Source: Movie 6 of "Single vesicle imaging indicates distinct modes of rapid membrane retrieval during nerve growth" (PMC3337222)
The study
The authors culture spinal neurons from stage 22 Xenopus laevis embryos, briefly label the surface of single growth cones (the motile tips of axons) with a membrane dye, and use fast confocal imaging to study where and when surface membrane is taken up.

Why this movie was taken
It is one of a set of focal dye-pulse recordings made to describe membrane behaviour in different parts of the growth cone, here with attention to the filopodia. No drug treatment is stated for this movie. Single panel, greyscale: the signal is FM 5-95, a lipophilic dye that fluoresces when in membrane. It labels the surface, then washes off the surface quickly; dye trapped in internalised membrane stays bright. The dye comes from a micropipette about 100 µm in front of the leading edge (top arrow, first frame); the first frame is before the pulse. Confocal images at 1 Hz; printed clock (min:s) from -00:01 to 00:26. Scale bar 5 µm. Arrows or arrowheads added by the authors may appear.

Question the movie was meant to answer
After the dye pulse, how do the filopodia behave, and where and when, if at all, do dye-labelled internal structures appear?

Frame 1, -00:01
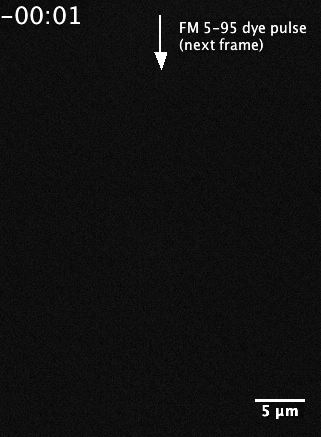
The growth cone is the motile tip of a Xenopus spinal axon. In growth cones generally, a central domain rich in microtubules and organelles feeds a thin actin-based periphery, where lamellipodial veils spread between filopodia, narrow bundles of actin filaments sheathed in plasma membrane. Filopodia lengthen as actin assembles at their tips and shorten as retrograde flow and disassembly win, so the cell must continually add, redistribute and retrieve membrane. Retrieval can run through small clathrin-coated vesicles or larger, actin-driven compartments such as macropinosomes, and the movie may help show which parts of the growth cone take part.

FM 5-95 inserts into the outer leaflet of the plasma membrane and cannot readily flip across it. A brief pulse from ahead of the leading edge should therefore mark the surface, and as that dye washes off, membrane that has closed off from the medium should stay bright. Persistence is the test, since a fold or ruffle still open to the bath should lose its dye.

At one second before the pulse, the growth cone is unlabelled and cannot be seen: the field holds only uniform background noise, even in the close-up. Its shape and motility are thus unknown, but this dark baseline means that any later membrane signal must come from the pulse, not from autofluorescence or earlier dye uptake.

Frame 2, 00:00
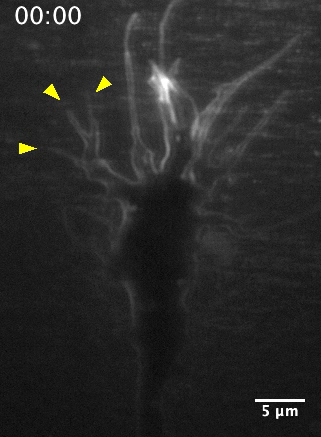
The pulse has reached the growth cone, and FM 5-95 has entered its exposed plasma membrane within the one-second interval, revealing long, partly branched filopodia fanning out from a broad central domain and the axon behind it. Insertion from water into the outer leaflet is fast, so this is a map of surface, not uptake. The interior of the central domain and axon stays dark, darker even than the dye-filled medium, which fits dye being excluded from the cytoplasm.

Filopodia and the front label more strongly than the axon margins, probably because dye arrives from ahead and narrow processes put much membrane into each optical section. The brightest patch, a spiky tuft ahead of the central domain, is probably a folded veil or several overlapping filopodia. Neither it nor the small spot behind it can yet be called internal. The authors mark three filopodia on one flank, but their motility cannot be judged from one labelled frame.

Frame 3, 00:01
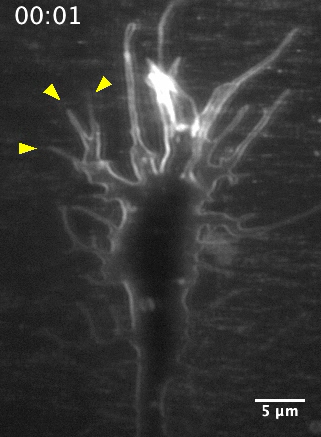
The growth cone is still taking up FM 5-95 into its surface as the pulse sweeps rearward. Membrane outlines have sharpened along the flanks and down both axon margins, while the central domain remains dark. The gain therefore mostly reflects more dye partitioning into existing plasma membrane, and side filopodia that now stand out were probably already there.

The spiky tuft brightens most, and an intense short segment now lies between it and the neighbouring filopodial bundle. This may be a folded veil edge filling with dye; one second is too short to separate that from new membrane closing off. The small spot behind the tuft stays put, and a faint rounded profile has appeared within the axon neck. Either could be internal or a surface fold, so washout must decide.

The marked filopodia keep essentially the same length. The long hooked filopodium's tip sits about 1 µm further back, perhaps bent by flow from the pipette rather than retracting by actin disassembly.

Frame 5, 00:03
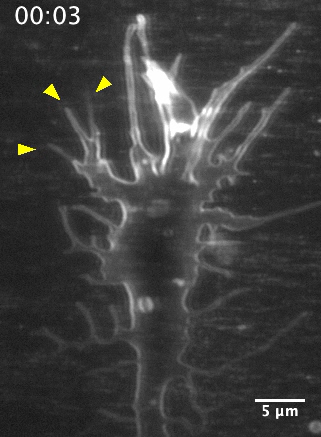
FM 5-95 is now reaching more sheltered membrane, as the dark shadow over the central domain and axon fills from the margins inward. The dye is probably creeping into the narrow cleft beneath the growth cone or diffusing along its ventral membrane. The early darkness may therefore partly have reflected unlabelled ventral membrane, not just dye exclusion from cytoplasm. Rear side filopodia and axon outlines are still gaining label for the same reason, whereas some frontal outlines have already stopped brightening.

The axon-neck profile sharpens in place into a divided, ring-like body about 1.5 µm across, and a fainter patch appears in the front of the central domain. Because they label as ventral dye arrives, either could still be an open surface fold. The bright bridge beside the tuft thickens, but it too needs washout.

The marked filopodia barely change length. A long frontal filopodium swings over within a second to meet its neighbour's tip, too fast for actin disassembly and probably passive bending in the flow.

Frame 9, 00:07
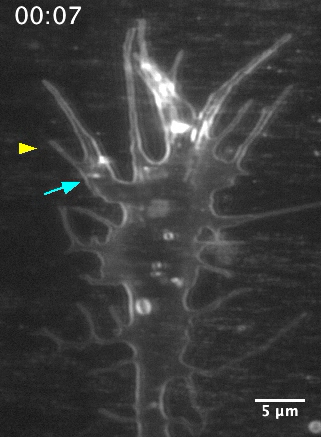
The growth cone's filopodia zip together at two sites. On the flank, two marked filopodia pair between 00:04 and 00:05 and stay paired. Parallel outlines remain visible, favouring lateral adhesion over membrane fusion. The joint tip lies about 3 µm beyond either earlier visible tip, too fast for actin assembly, so the fainter filopodium probably swung down into the focal plane. In the frontal bundle beyond the tuft, a shorter filopodium with its own tip at 00:05 closes onto its long neighbour by 00:07, and the distal 3.5 µm of the pair stands out as a bright line.

Where the flank filopodia converge, small spots and ring-like profiles appear in the thin web by 00:06, and a short bright body lies there by 00:07, near the arrow the authors show from 00:05. A brighter spot intensifies on the web's inner margin, where label was already strong. The timing suggests that merging shafts and veil trap membrane, although open folds remain possible. Beside the tuft, the bright bridge breaks away from the frontal bundle after 00:03, leaving a compact oval body at its end, and filopodial roots give way to a smooth margin with bright spots just behind it.

Frontal outlines dim, but rear flank and axon outlines only peak around 00:05. The central and axon-neck rings brighten over the same seconds, so ventral invaginations filling with dye are not excluded. They emerge in place, with no visible transport from the filopodia.

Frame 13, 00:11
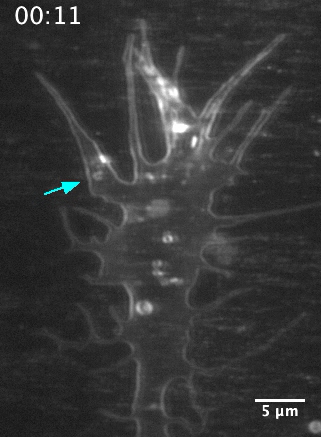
The third marked flank filopodium now joins the paired shaft. It changes little in length until 00:09, and by 00:10 its free tip and the notch beside it are gone, leaving a single outer margin running up to the shared tip. Losing about 5 µm in a second is too fast for actin disassembly, so the filopodium probably swung over and zipped on laterally, with veil bridging its base. The joint tip advances about 1 µm over the interval.

In the web at this base, the short bright body changes from a bar into a small ring, as expected of a dye-labelled membrane around an unlabelled lumen. It predates this last merger, so the earlier pairing is the likelier source. Small side filopodia on the opposite flank also give way to a smoother margin.

Membrane at the frontal roots moves inward: the compact oval body beside the tuft slides about 0.75 µm rearward, and a bright spot behind the new smooth margin shifts almost 1 µm while brightening, probably carried by retrograde actin flow. Flank and axon outlines are now fading, yet the nearest central ring still gains contrast and the bright line in the paired frontal filopodia holds while the shaft below it dims. That favours membrane already closed off, though sheltered folds that lose dye slowly are not yet excluded.

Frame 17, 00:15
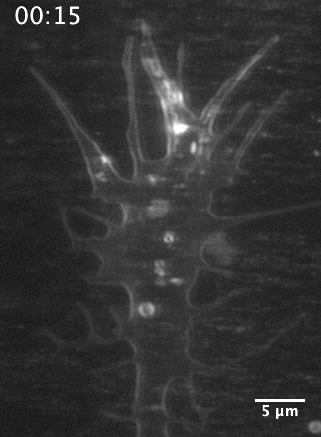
The growth cone's filopodial region is consolidating rather than making new contacts, while surface FM 5-95 keeps washing out. The bright tuft gathers inward: its strand reaching the neighbouring filopodium draws away over about three seconds, leaving a blunt, lobed end. A weak contact probably let go and the slack membrane folded back, consistent with lateral adhesion rather than fusion. Between these two processes the rounded notch flattens and its margin creeps forward, probably a small veil advance.

The two merged shafts behave oppositely. The flank shaft reaches almost 1 µm further out at a steady 0.2 µm/s with no gain from straightening, so its tip is probably assembling actin faster than retrograde flow removes it. The paired frontal shaft instead draws back about 0.6 µm, and its bright line moves back with it, as if fixed to the shaft.

The small ring in the flank web becomes lobed and barely moves, and the compact body beside the tuft slips about 0.65 µm rearward. One or two spots only about 0.4 µm across now lie behind the frontal filopodial roots, small enough to be vesicles. The central and axon-neck rings stay distinct as outlines dim, but they are dimming too. None of these structures travels far. The tuft's brightest patch could still be densely folded surface.

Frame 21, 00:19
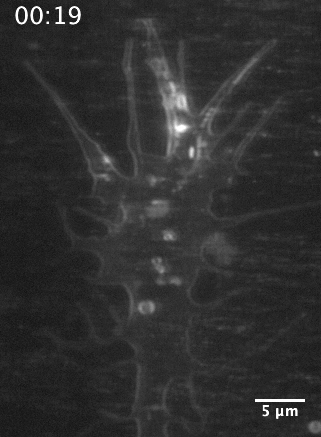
The growth cone is now mainly clearing FM 5-95 from its exposed surface, but not all retained-looking membrane behaves alike. The flank-web body and the bright line in the paired frontal shaft lose only about a tenth of their contrast, while the open shaft below that line and the axon outline lose about a quarter. The central and axon-neck rings lose about a fifth, so their retention is less decisive. The web ring flattens into a short bar whose outer end meets the shaft's margin, leaving open whether it is a free compartment or a tubule or fold still joined to the surface. The nearest central ring loses its clear lumen, perhaps by tilting, collapsing or leaving focus.

The spots behind the frontal roots lengthen into a short row of small puncta leading into the central domain, probably vesicles or a beaded tubule. The tuft swings sideways by under 1 µm, and its dense label resolves into an elongated, ring-like profile. Small banded profiles also stand out at the adjoining filopodial root, but overlapping folds would look similar.

The merged flank shaft reaches roughly another 1 µm outward, with no new contact evident. The compact body slips about 0.5 µm rearward, perhaps carried by retrograde actin flow; no long-range transport appears.

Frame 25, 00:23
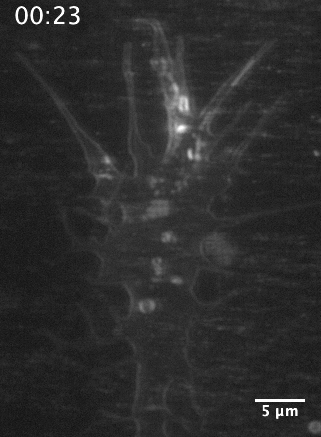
The growth cone keeps its brightest membrane near the filopodial bases while filopodia and veils remodel around it. The flank-web bar loses no measurable contrast and the line in the paired frontal shaft very little, whereas the open shaft below that line keeps dimming; this best supports membrane trapped where filopodia merge, although a tight surface pocket could also retain dye. The central and axon-neck rings persist but fade about as fast as the axon outline, so this interval adds little to the case that they are closed.

The tuft's elongated profile sharpens into two bright walls around a dark lumen. Beside it, the compact body gains a foot toward the adjoining filopodial root and becomes L-shaped. It may be touching or fusing with a neighbouring compartment, or turning within a fold; no join can be proved. Its rearward slide has slowed to about 0.3 µm, and none of the large bodies travels toward the axon.

The merged flank shaft reaches about another 1 µm outward, probably by actin assembly at its tip. Its rounded notch with the next filopodium flattens, and that filopodium's other side flares at the base, probably small veil advances. The long frontal filopodium's tip hooks sideways, more like bending than retraction.

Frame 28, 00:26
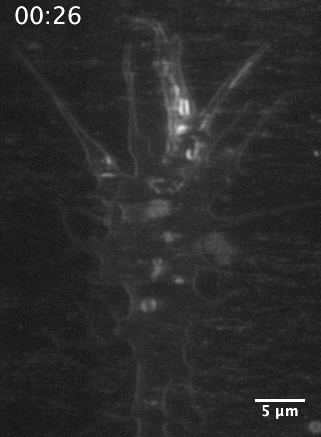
The growth cone ends the recording with FM 5-95 largely cleared from its flank and axon surfaces but still held at sites of filopodial merging and in compartments near where they first appeared. From 00:11 the flank-web bar has lost none of its measured contrast and the line in the paired frontal shaft about a quarter, while open shaft and axon outlines have lost about two thirds, making trapped or internalised membrane the best reading there. The central and axon-neck rings have lost about half, so sheltered folds are harder to exclude for them. A row of small puncta, each about 0.4 µm across, still trails from the frontal roots into the central domain and is consistent with vesicles.

These structures are still remodelling. The L-shaped body and its neighbour now form a continuous hook around a dark lumen, consistent with joining membranes or a turning fold. At the front of the central domain, scattered spots resolve into a V-shaped outline, perhaps by coalescing or entering focus.

The paired frontal shaft and its bright line draw back together by another 0.3 to 0.4 µm, probably with retrograde flow. Two other frontal filopodia lean together, probably making another contact, but the merged flank shaft barely extends. No large compartment visibly travels down the axon within these 26 seconds.

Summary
A growth cone's filopodia and veils constantly rearrange actin-supported membrane, so the cell must recover surface as well as add it. FM 5-95 labels the exposed membrane by 00:00, and sheltered, probably ventral, membrane by 00:03. Two flank filopodia zip together between 00:04 and 00:05, two frontal filopodia zip together between 00:05 and 00:07, and a third flank filopodium joins by 00:10. The steps are too fast for actin turnover alone, so swinging and lateral adhesion probably dominate. A bright body appears in the flank web by 00:07, becomes a ring by 00:11 and a flat bar by 00:19; the frontal pair keeps a bright line about 3.4 µm long. Afterwards the flank shaft extends steadily by 4 to 5 µm in 21 s, while the frontal shaft draws back about 2 µm with its line. Beside the tuft, a compact body breaks off a bright bridge by 00:04, slides about 2.4 µm rearward and becomes hook-shaped by 00:26. Small puncta form a row behind the frontal roots by 00:19, and rings persist in the central domain and axon neck. The cell thus appears to trap membrane where filopodia meet and draw some of it inward over micrometres, without visible transport down the axon.

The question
The movie answers partly. Filopodia repeatedly meet and merge: the three marked ones form one shaft by 00:10, still joined at 00:26, and a frontal pair stays zipped from 00:07. Labelled, apparently internal structures appear in the web between merging filopodia (00:06–00:11), along the frontal pair (from 00:07), at frontal filopodial roots (from 00:04, with small puncta from 00:11), and in the central domain and axon neck (faint from 00:01–00:03, distinct by 00:07). Between 00:11 and 00:26 the web body loses no measurable contrast and the frontal line about a quarter, while open shafts and axon outlines lose about two thirds. That favours trapped membrane at merger sites. The central and axon-neck rings lose about half, a weaker difference, although the nearest central ring still brightened as outlines began to fade. Closure is never seen, and merging is linked to uptake only by place and timing.

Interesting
1. Two independent filopodial mergers are each followed within about two seconds by label that outlasts the open surface: a ring in the flank web and a line in the frontal pair. Contact may trap membrane and trigger uptake, or simply shelter dye between adhering shafts. Confidence is high for the sequence, low for cause. Test: image many mergers with a membrane-impermeant fluid marker plus an actin reporter, then compare with contacts made when actin assembly is inhibited.

2. The compact body beside the tuft slides rearward at up to about 0.18 µm/s, then slows, and the frontal filopodium's line recedes at about 0.1 µm/s with its shaft. Beads coupled to filopodial actin in other cell types move inward at about 0.15 µm/s (PMC8960877), so retrograde flow is a plausible carrier. Confidence is high for the motion, moderate for the carrier. Test: track dye and actin speckles together, then slow flow with a myosin II inhibitor.

3. A ring-like body well outside the visible growth cone, beside the axon, labels from 00:01 and keeps about half its contrast from 00:11 to 00:26, as much as the axon-neck ring. It may be shed membrane or debris, and it shows that persistence alone does not prove uptake. Confidence is high for the comparison. Test: quench surface dye with an impermeant quencher, and use z-stacks to check for connections.

